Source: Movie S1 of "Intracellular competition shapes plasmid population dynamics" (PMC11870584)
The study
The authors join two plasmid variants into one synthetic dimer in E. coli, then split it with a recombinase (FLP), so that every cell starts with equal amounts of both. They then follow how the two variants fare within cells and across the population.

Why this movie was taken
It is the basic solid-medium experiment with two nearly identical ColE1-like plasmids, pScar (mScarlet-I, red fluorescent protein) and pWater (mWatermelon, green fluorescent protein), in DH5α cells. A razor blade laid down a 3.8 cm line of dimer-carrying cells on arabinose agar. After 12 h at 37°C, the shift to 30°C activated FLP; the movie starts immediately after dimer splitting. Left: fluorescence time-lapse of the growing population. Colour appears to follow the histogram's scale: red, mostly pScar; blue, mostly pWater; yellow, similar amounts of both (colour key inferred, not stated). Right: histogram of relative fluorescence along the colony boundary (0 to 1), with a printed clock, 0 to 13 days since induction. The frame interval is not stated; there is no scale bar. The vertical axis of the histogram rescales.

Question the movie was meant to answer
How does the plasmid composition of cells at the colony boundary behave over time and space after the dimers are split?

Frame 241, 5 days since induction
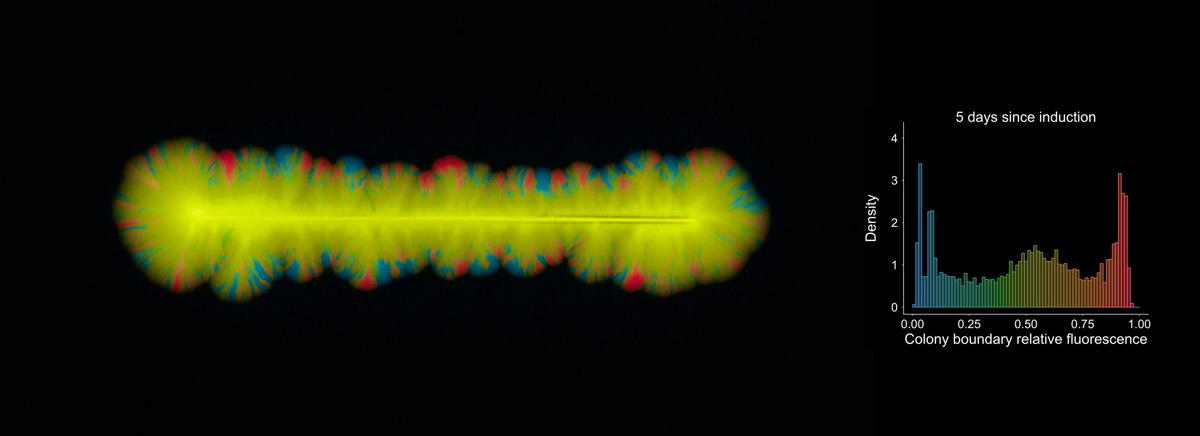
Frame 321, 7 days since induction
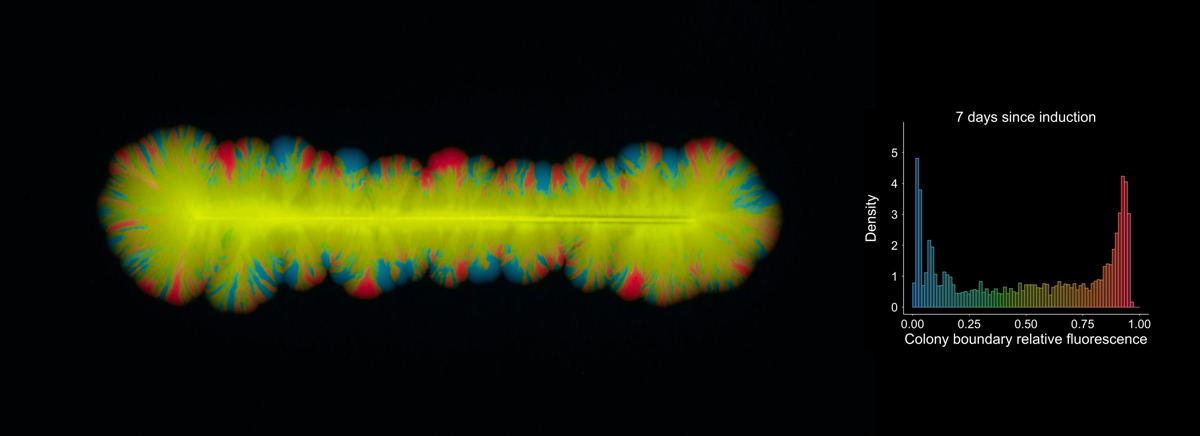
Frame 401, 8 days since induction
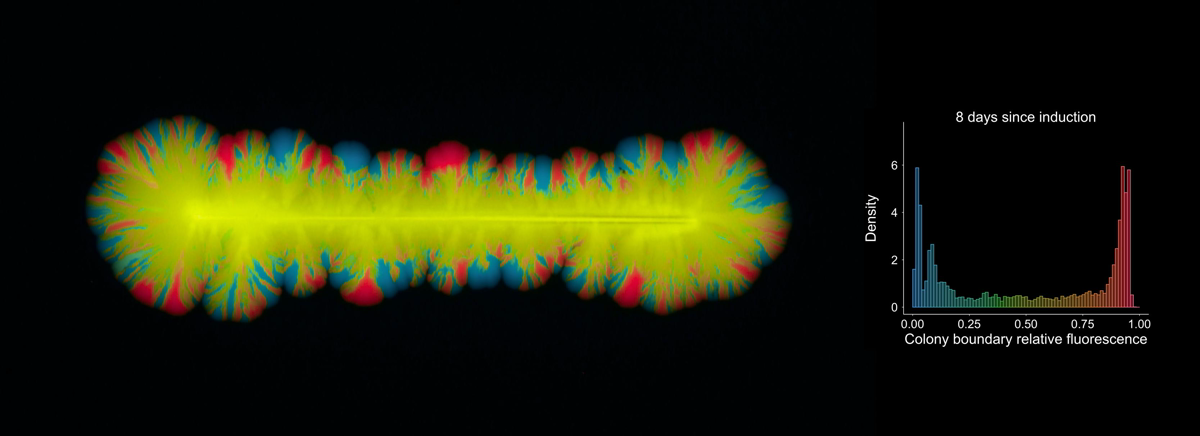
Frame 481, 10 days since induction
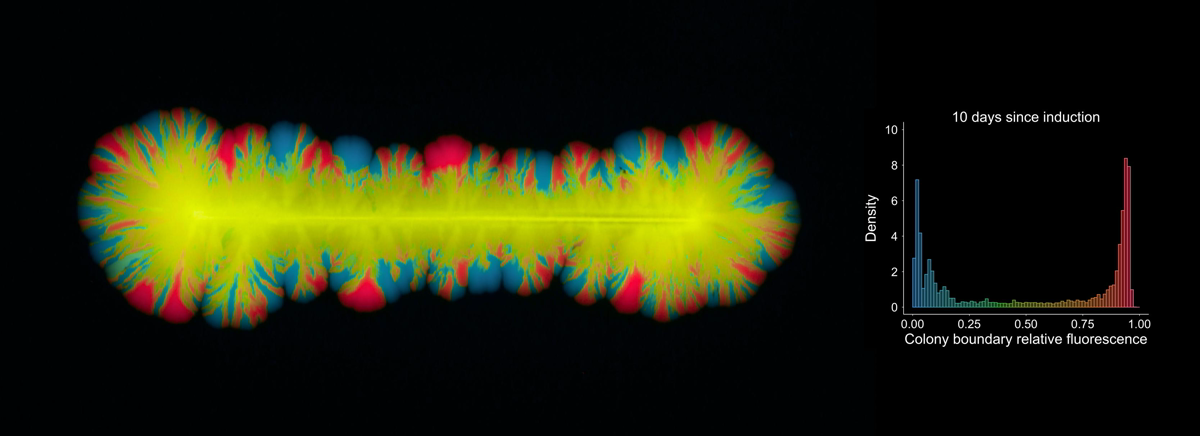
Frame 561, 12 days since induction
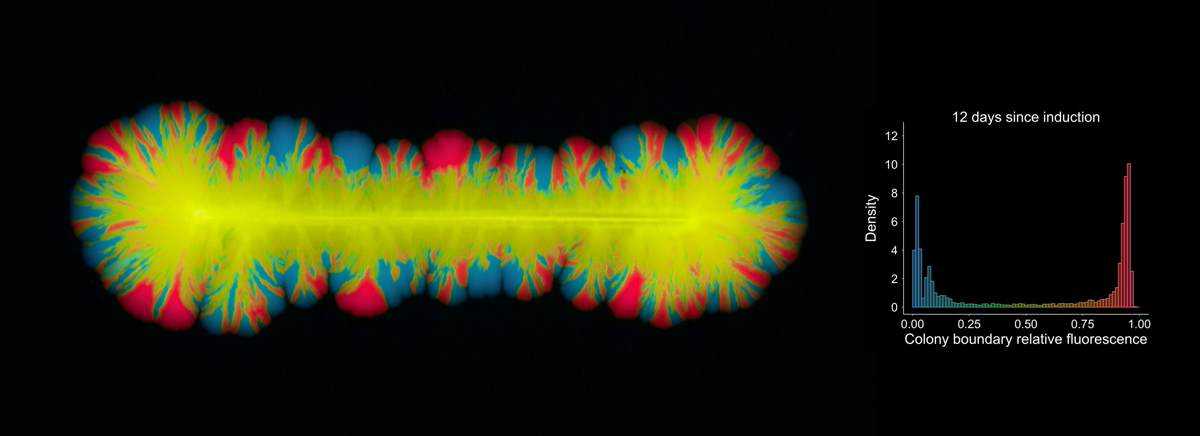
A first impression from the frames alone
Enclosed near-pure patches fade back toward the mixed signal days after the front has passed. Frames: the two pWater streaks are strongly pWater around frames 219-309. By frames 527-637 the longer one looks pWater-biased but more mixed, and the shorter one has shrunk to a small, only slightly biased remnant. The pScar streak beside them also shifts from deep to paler pScar. Several faint pScar-biased streaks deeper inside become hard to see. The patches keep their positions but not their purity, so the colony's record of its history is not fully frozen. Established: a cell that has lost a variant cannot regain it without DNA transfer, and ColE1-like plasmids do not transfer without conjugation functions supplied by another element. Inference: mixed cells may slowly overgrow or underlie the patches as the colony thickens, or light from the brightening mixed interior may spill into them. Reporter released by lysed cells, or slow residual mixing, is less likely.

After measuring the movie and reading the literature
Old colour patches fade slightly, cause unproven
In two bacterial colonies, patches of cells left behind the growing edge with mostly one plasmid's colour drift slightly toward the mixed colour over about a week while staying in place; the cause is untested, and blending of light or display effects in a thickening colony is my best guess.

The tests that would settle the cause could not be run: there are no raw channels, depth sections, replated streaks or time-lapse of a colony without mixed cells. What follows establishes a small change, not its mechanism.

When a bacterial colony expands, its edge leaves behind patches whose colour records which plasmid each lineage kept. The first reader thought near-pure streaks in the left lobe later fade toward the mixed colour.

Decoding the colours with the movie's own scale, the direction is right and the size modest. The long pWater streak moves from 0.234 to 0.304, the short one, never near-pure, from 0.417 to 0.475, and the pScar streak hardly at all, 0.896 to 0.883. Across this colony 28 of 29 enclosed patches move toward mixed, and none disappears. In the only other plate movie opened, 25 of 25 do, and 2 of 9 pWater patches fall wholly below threshold. Patches stay in place.

My best guess is that the pattern is fixed and the signal blends or is compressed as the colony thickens. Nearly pure wide cores in the first colony hardly move, and light added to the purest pWater areas is almost as pure as before. Steep colour borders soften by about a tenth.

Several measurements speak against a simple optical account. A local halo explains only 9-10% of the change in one movie and 16-22% in the other. Narrow patches do not fade significantly more than wide ones. Among moderately pWater pixels, those farther from mixed tissue change more. Pure pScar cores in the second movie do drift (all). The contaminating share of the long streak rises with time, and a broad pale-pWater sector drifts without close mixed neighbours.

Burial or intermixing by mixed cells therefore remains possible. E. coli colonies thicken behind the front at a slowing rate, and the drift in the first colony also slows. Reporter ageing or channel normalisation may contribute, since pWater fading grows with depth while pScar fading shrinks. Plasmid regain is unlikely on established knowledge.

The source paper shows end images, boundary histograms and distance plots, and I found nothing on interior change with time. The nearest work opened calls such interiors a frozen record. Fixed positions agree with that. What remains is a small drift of colour ratio in two colonies, a caution for reading purity from old patches, and probably an imaging effect rather than new biology.

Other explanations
1. Vertical growth, burial or intermixing with mixed cells (about 25%). For: E. coli colonies grow vertically behind the front, slowing with time (PMC12106844); colony-wide S1 drift also slows; the contaminating share of the long streak rises. Against: no depth data; most patches keep their outlines; S1 pure cores stay pure; S5 drift slows much less; the vertical slowdown in that paper begins after about a day. My earlier argument that the fade peaks at days 8-11 holds only for the left-lobe streaks and no longer counts against this rival.

2. Age-dependent reporter change or per-frame channel normalisation (about 20% as main cause). For: mixed tissue drifts +0.006; pWater fade grows with depth while pScar fade shrinks; channels are normalised at the inoculation line, whose display brightness changes abruptly in S5. Against: a one-way red shift cannot move 0.7-0.9 pixels toward mixed.

3. Reporter leaked from lysed cells, or plasmid transfer (about 3%). Against: pure wide S1 cores stay pure; ColE1-like plasmids do not self-transfer (established knowledge). S5 pScar cores do drift, which is not explained.

4. Sample drift or selection of extremes (about 2%). Against: unshifted data, separate selection and baseline frames, 53 of 54 patches.

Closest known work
Nearest opened: PMC5728587, four-colour E. coli expansions that leave a 'frozen record' with virtually all growth at the edge. Same: fixed sector positions. Differs: single-colour strains, no interior fading found in the passages read. What is left as new is only a small measured drift of interior ratio, of unknown cause.

PMC12106844 (opened): interior of E. coli colonies thickens, then slows, with a death zone. Same: interior not inert. Differs: monoclonal, no colour ratio.

PMC9262894 (opened): mixed multi-plasmid fluorescent colonies. Differs: no later fading found in the passages read.

Abstract only: PMC6170782 (clonal mixing with adhesion), PMC10958774 (spherical fronts), PMC7500096 (intracellular plasmid competition).

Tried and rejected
- Linear drift correction: exaggerated the streak fade (0.327 against 0.304 at the end); dropped.
- First box for the short streak missed it; replaced.
- 'Thin patches fade most': not supported patch by patch in either movie; dropped.
- 'Fade peaks on days 8-11': true of the two pWater streaks only; colony-wide it is fastest earlier.
- Uniform blur: R2 at most 0.03 in S1, 0.06 in S5.
- Constant-fraction spill: fraction rises.
- Saturation or compression: cannot be settled, because intensity was rebuilt from display brightness assuming equal maxima for all ratios.
- Exposure step near frame 500: none seen.

